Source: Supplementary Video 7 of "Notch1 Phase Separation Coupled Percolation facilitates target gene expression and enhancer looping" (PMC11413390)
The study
The authors use OptoNotch, a light-controlled construct in which blue light triggers a split TEV protease to cut N1ICD from a membrane tether, to study how N1ICD and its parts behave in living human cells and affect transcription.

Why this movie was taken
It is one of a set of photobleaching (FRAP) movies comparing full-length N1ICD with truncated versions. Here the cell expresses ΔTAD OptoNotch, which lacks the C-terminal, intrinsically disordered transcriptional activation domain. The cells are most likely HEK293, used for this construct elsewhere in the same figure. Grey signal is the mEmerald green fluorescent tag on the construct. Single panel, spinning disc confocal, live at 37 °C. The yellow circle marks the bleached area, which the paper describes as nuclear; no nuclear marker is shown. The clock runs from 0 to about 5 min 6 s, with measurements about every 2 s. Whether the first frame is before or just after the bleach is not stated. Scale bar 10 µm.

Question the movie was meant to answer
What happens to fluorescence inside the circled area over time, and how does it compare with the rest of the cell?

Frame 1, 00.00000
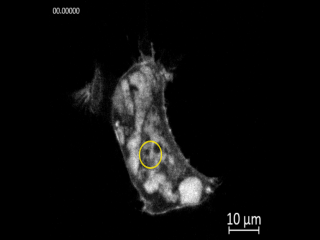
This human cell, probably HEK293, expresses N1ICD without its C-terminal disordered activation domain, tagged with mEmerald and built as a membrane-tethered construct. Blue light reassembles the split TEV protease, which cuts the tether so N1ICD can move into the nucleus. From other work, N1ICD binds the DNA-binding protein CSL through its RAM and ankyrin regions and recruits Mastermind there, and in 293T cells it collects in small nuclear puncta whose formation is strongly reduced when most of the activation domain is deleted (PMC13674738). Bleaching tests how freely the truncated protein moves: mobile molecules refill the spot from outside, whereas bound or trapped ones leave it dark.

The construct currently occupies several pools. It outlines the plasma membrane and its fine protrusions, as expected for uncut protein, and fills large, smooth, bright rounded and elongated internal bodies. These could be lobes of an irregular nucleus, several nuclei, overloaded membrane compartments or protein accumulations; without a nuclear marker I cannot choose. The interior lacks the field of many small round puncta seen in the companion recording of full-length N1ICD, which would fit a loss of condensate formation, though one cell cannot prove it. The circled region, roughly 7 µm across, carries moderate, uneven signal around two dark pockets, possibly nucleoli or vesicles that exclude the protein. Its signal continues across the circle without a sharp step, so this frame does not show a clear bleached disc. Either a prebleach state or a shallow bleach remains possible.

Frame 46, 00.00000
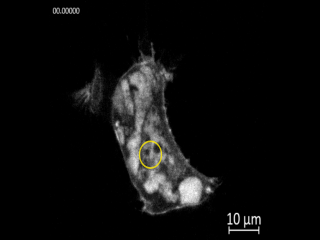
The cell has not visibly changed, and its clock still reads zero, so this interval is a hold on one moment and says nothing about how fast the truncated N1ICD moves. The unchanged membrane outline, bright internal bodies and circled region therefore cannot be read as a stable or immobile pool.

The marked region does look like part of a larger pocketed area. Similar rounded, signal-poor pockets lie just above and below the circle, and the larger pocket inside it sits against its edge, so these gaps probably come from structures that exclude the construct, such as nucleoli or vesicles, rather than from the laser. The mEmerald signal between them continues across the boundary at similar brightness, which favours a prebleach state, although a shallow bleach is not ruled out. Mobility can be judged only once the circled signal drops and time advances.

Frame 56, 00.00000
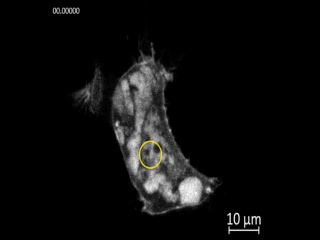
The cell is still at time zero and its truncated N1ICD has not visibly redistributed: the membrane outline, the bright internal bodies and the circled region all keep the same pattern. This remains a held moment, so it gives no information on recovery or mobility.

One earlier point can be sharpened. The larger pocket does not stop at the circle's edge but continues beneath the drawn outline as a single rounded structure, roughly 2.5 to 3 µm across, among several smaller signal-poor pockets inside and just outside the circle. Because these gaps do not follow the target's boundary, they most likely mark structures that exclude the mEmerald-tagged protein. Nucleoli would fit if this is the nucleus, and vacuoles or vesicles would fit if it is cytoplasm; the signal alone cannot separate them. Construct fluorescence between the pockets still crosses the boundary without a step, so a prebleach state remains the better guess.

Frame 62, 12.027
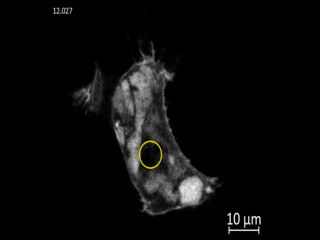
The laser has now destroyed most of the mEmerald fluorescence in the circled area: between 0 and 12 s it falls to about a tenth of its starting level, and the pockets can no longer be told from their surroundings. This settles that the zero-time images were prebleach. The truncated N1ICD is presumably still there but dark, so the loss reports bleaching, not protein leaving or being degraded.

The loss also spreads unevenly beyond the circle. The pocketed region just around it falls to about 40% and the part farther above it to about 60%, and the lobed body below drops by almost half on its nearer side and by about a third on its farther side. The elongated body right beside the circle loses only a fifth, evenly across its width rather than on the facing side, and the large round body farther away only about 6%. Stray laser light alone should not spare the closest neighbour more than the lobed body, so the strongly dimmed areas probably share a connected pool whose mobile molecules crossed the beam during bleaching, while the bright bodies are separate compartments or exchange slowly. The long body's even loss could be scattered laser light or mixing inside it. Recovery cannot be judged yet, because the bleach's end time is unknown.

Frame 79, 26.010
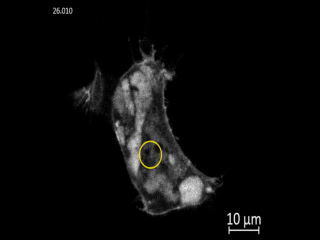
Truncated N1ICD is flowing back into the bleached area, so at least part of this pool is mobile. The return starts at once and is fastest early: the circle climbs from about a tenth of its starting level just after 12 s to about a quarter by 14 s, a third by 18 s and over 40% by 26 s. Unbleached molecules probably diffuse in from the connected pool, because the pocketed region farther above the circle loses roughly a tenth of its signal over the same seconds while the circle fills. Synthesis and maturation of new mEmerald would be far too slow. Part of the quick return may still be dye leaving a reversible dark state, which in GFP-tagged proteins can mimic fast mobility (PMC4169462).

The adjacent long body also regains about half of its loss within roughly ten seconds, from four fifths to nine tenths of its starting level. This could be mixing with unbleached protein in its own far end or the same dye recovery. The large round body, which the laser barely touched, instead dims by about 8% while its neighbours brighten, a first hint that it may be feeding the depleted pool.

The returning protein again leaves small gaps, much as before bleaching, which supports structures that exclude the construct but not whether they are nucleoli or vesicles. Incomplete recovery does not yet prove an immobile fraction, because bleaching also depleted the neighbouring pool.

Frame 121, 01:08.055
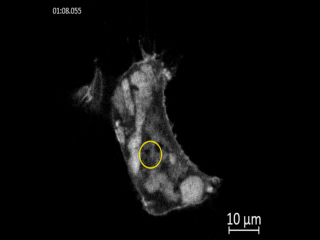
Truncated N1ICD keeps refilling the bleached area at a falling rate: the circle rises from 43% of its starting level at 26 s to about 50% at 40 s and 55% at 68 s. The pocketed region around it now holds about 60% of its own starting signal, so the mobile pool has come close to evening out locally. Because that pool was itself depleted, the shortfall still cannot be assigned to bound protein.

The bodies around the pool show who exchanges. The large round body loses a further 14% of its signal over this interval, while the lobed body between it and the circle gains about 8%. The long body beside the circle and the bodies at the far end stay level, and the signal summed over the cell does not fall. Bleaching from repeated imaging or a general focus shift would dim the other bodies too, so truncated N1ICD is probably draining slowly from the round body into the depleted pool.

The small gaps inside and beside the circle hold their positions as signal returns around them, as expected for persistent structures that exclude the construct. The long body's steady signal and steep edge argue against free mixing with the circled pool.

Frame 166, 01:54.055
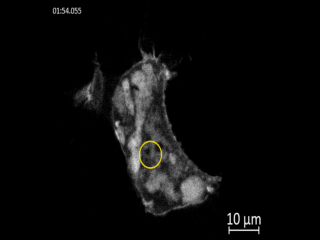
Truncated N1ICD has largely stopped accumulating in the bleached area: from 1:08 to 1:54 the circle rises only from about 55 to 58% of its starting level, while the dim pocketed region around it reaches 61 to 64% of its own. The plateau fits a mobile pool that has evened out locally, with most of the remaining loss shared by the whole depleted pool. A slowly exchanging bound fraction could still be hidden within it.

The large round body keeps dimming but more slowly, losing about another 5% before it too levels off. Its fall since the bleach follows a single decay with a half-time of roughly 25 s, and the lobed body's partial return follows a similar course. This supports exchange of the construct between the round body and the depleted pool, slower than refilling within the pool itself.

The long body beside the circle keeps its signal and shows no dimmer zone facing the bleached pool. Almost two minutes into the recording, this strengthens the case for little exchange between them, though not for immobility inside the body.

The cell is meanwhile remodelling its surface: fine protrusions at the upper end change shape, and the membrane at the lower corners becomes more angular. The gaps around the circle stay put, so this movement barely disturbs the measured area.

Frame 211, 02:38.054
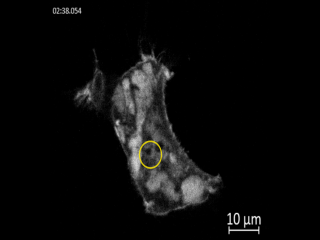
The truncated N1ICD pool in the bleached area stays on its plateau: from 1:54 to 2:38 the circle remains at 58% of its starting level, close to the dim, pocketed region around it. The flat phase has now lasted about 90 s, against a visible return mostly over by about 40 s, so the readily mobile molecules have probably finished redistributing locally. The large round body also levels off, changing by only 1 to 2%, as expected if it has come near balance with the depleted pool. Any further exchange must be slow or too small to see here.

The long body still does not visibly feed the depleted pool beside it. Its steep edge alone would not show a barrier, because a freely exchanging compartment that concentrates the protein would also keep one; the better evidence is that it has kept about nine tenths of its starting signal while its neighbour remains near 60%.

At the lower right corner, a compact bright spot beside the round body dims by about a third and spreads into an elongated fold, probably membrane unpacking or leaving the focal plane. Protrusions keep changing at the upper end, while the gaps in and beside the circle hold their places.

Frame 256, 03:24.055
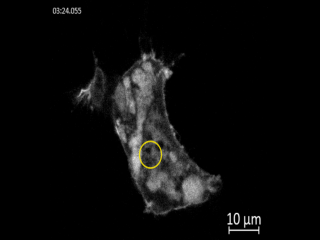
Truncated N1ICD in the bleached area remains at its plateau: from 2:38 to 3:24 the circle stays at 58% of its starting level and still resembles the dim, pocketed region around it. The flat phase now exceeds two minutes, so any remaining exchange with bound protein or the bright bodies is slow or small.

The plateau also limits supply from the membrane. The blue light normally used to image mEmerald could itself activate the split protease, yet the cell outline stays clearly labelled and the circle gains nothing visible. Signal summed over the cell is steady, so bleaching from imaging is slight. Any release of new N1ICD is therefore probably too small to see here.

The interior is slowly shifting. The long body's neck has thinned to about 2.4 µm and a narrow, signal-poor seam separates it from the depleted pool, as it did before bleaching. The larger pocket slides a few tenths of a micrometre outward across the circle's edge, while the smaller one keeps its place.

The cell surface is more active. The tip of a thin protrusion at the upper right brightens into a short rod as it swings upward and slightly back toward the cell, and the lower right corner opens into a loop. The separate, thin labelled profile on the left gathers its fringe into sharper, brighter folds, probably ruffling membrane stacked in the focal plane rather than new construct.

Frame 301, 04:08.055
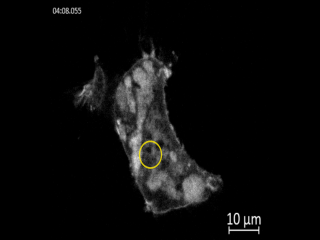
Truncated N1ICD in the bleached area still shows no clear net gain: from 3:24 to 4:08 the circle stays at 58 to 59% of its starting level, and the long body beside it stays bright. The plateau has now lasted about three minutes, so the readily exchanging protein looks fully redistributed. A slow bound fraction is still possible, but it must be small or exchange over many minutes, because signal summed over the cell changes by only about 1% here and imaging bleaching could mask only a very small return.

The separate profile on the left now supports the ruffle reading. Its sharp, bright folds loosen over about 30 s into a broader, dimmer fringe with a small ring, while the main cell's far-end bodies keep their signal. Membrane folds unstacking or leaving the focal plane explain this better than bleaching or loss of construct. Its thin upward protrusion also shortens to a rounded tip, probably by retraction.

On the main cell, the thin protrusion at the upper right swings upward and about 3 µm inward and appears broken into spots, perhaps partly out of focus, while the loop at the lower right tightens into a ring. This fits continuing actin-driven membrane turnover at the edge. The whole cell body also creeps slightly, by a few tenths of a micrometre, carrying its internal bodies with it.

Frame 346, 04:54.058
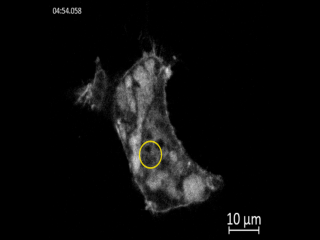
Truncated N1ICD in the bleached area remains level. From 4:08 to 4:54 the circle holds 58 to 59% of its starting signal, so the plateau now approaches four minutes, and this interval again reveals no slow return from a bound fraction. The pocketed region above the circle creeps up slightly, while the circle and the region beside it do not follow, so this more likely reflects the cell's slow shift through the focal plane than a new supply of protein.

The boundary of the long bright body persists. Its neck narrows gradually, now to about 2.2 µm, and the thin, signal-poor seam on the side facing the depleted pool remains. A seam emptier than both sides, present since before bleaching, suggests two separate compartments with excluded space between them rather than one pool with a concentration step. It does not tell which compartment is nuclear.

At the surface, the upper-right protrusion shortens to a single bright spot near the cell. The fringe of the separate left-hand profile straightens into ribs without regaining its earlier brightness, so its folds are rearranging, but a full second gathering is not shown.

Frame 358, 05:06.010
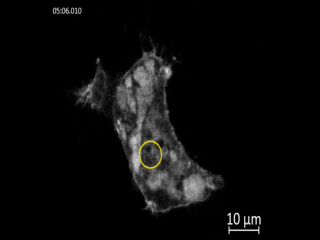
The truncated N1ICD pool ends the recording still on its plateau: from 4:54 to 5:06 the circle shows no gain and holds about 58% of its starting signal. In this cell, the bleached area therefore recovered partially, about half of its eventual return within 6 s of the first dark image and most of it by about 40 s, then stayed nearly flat to the end. The pocketed region next to it and the lobed body hold about 55 to 67% of their own starting signal, almost the same fraction. A mobile pool sharing its loss with depleted surroundings explains this best, and leaves room for only a small bound fraction in the circle, perhaps a tenth. Any effect of the missing activation domain would need repeated comparison with full-length N1ICD.

The long body stays bright and the seam along its neck persists, which favours separate compartments, though still not which is nuclear. The small gap in the circle remains, while the larger one now lies mostly beyond the circle's edge, having slid with the slowly creeping cell by about a micrometre since the early recovery.

At the lower right corner, the membrane ring loses its open centre and becomes a bright fold beside a dim flap, probably continued ruffling, without disturbing the measured area.

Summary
OptoNotch holds mEmerald-tagged N1ICD at the membrane until blue light reassembles a protease that frees it. Bleaching then tests how readily the truncated protein, lacking its activation domain, moves. At time zero it outlines the plasma membrane, fills several large smooth bodies, and occupies a dimmer pocketed pool containing the circle; it does not form the many small puncta seen with full-length N1ICD in a companion recording. By 12 s the circle holds a tenth of its signal. The surrounding pool and the lobed body below lose roughly a third to over half of theirs, while the adjacent long body loses a fifth and the large round body only about 6%, so the protein occupies pools that exchange unequally. The circle refills at once, to about a quarter by 14 s, 50% by 40 s and 58% by 1:54, and then stays flat to 5:06 beside surroundings left at much the same fraction of their start. Meanwhile the round body drains by about a quarter and the lobed body partly refills. Mobile protein evening out within a depleted pool, slowly topped up from the round body, explains this best. The membrane label persists, protrusions and folds keep changing, and the cell creeps slightly. No new release of N1ICD from the membrane is visible.

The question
The circled fluorescence falls to about 10% between 0 and 12 s, regains half of its eventual return by about 18 s and most of it by 40 s, and plateaus near 58% to the end. Relative to their own starting signal, the adjacent pool ends at about 58 to 67% and the lobed body at about 56 to 63%. The far-end bodies stay near 90 to 95%, and whole-cell signal falls less than 4% between 26 s and the end, so imaging bleaching is minor. The movie therefore answers the descriptive question clearly, and suggests that most protein in this pool is mobile, with a bound fraction of perhaps a tenth at most. Reversible dark states of the dye could inflate the first seconds of recovery. In the companion full-length movie, bleached puncta are still brightening at five minutes and reach only about half of their start; that contrast fits a more freely moving truncated protein, but one cell of each, with different structures bleached, cannot establish it. Nor can the movie show that the bleached area is nuclear.

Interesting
First, the long body beside the circle loses only a fifth of its signal, evenly across its width, and regains half of that within about ten seconds, while the lobed body farther away loses up to half. A thin empty seam separates the long body from the pool even before bleaching. Separate compartments, each mixing internally, are likely; confidence is moderate, because dye recovery could also explain the quick rebound. Nuclear and membrane markers in three dimensions, plus repeated bleaching of one spot, would test connectivity.

Second, the large round body, hardly touched by the laser, loses about a quarter of its signal with a half-time of roughly 25 s and then levels off, while the lobed body next to it brightens and whole-cell signal stays constant. Slow exchange with the depleted pool is the best reading; confidence is moderate, since only one prebleach image exists. Bleaching the round body itself, and an unbleached control cell, would test it.

Third, the interior lacks small puncta. Other work finds that deleting most of the activation domain disrupts N1ICD puncta in 293T cells (PMC13674738), so this may be the truncation's effect; confidence is low from one cell. Counting puncta in many cells matched for expression, with a nuclear marker, would test it.

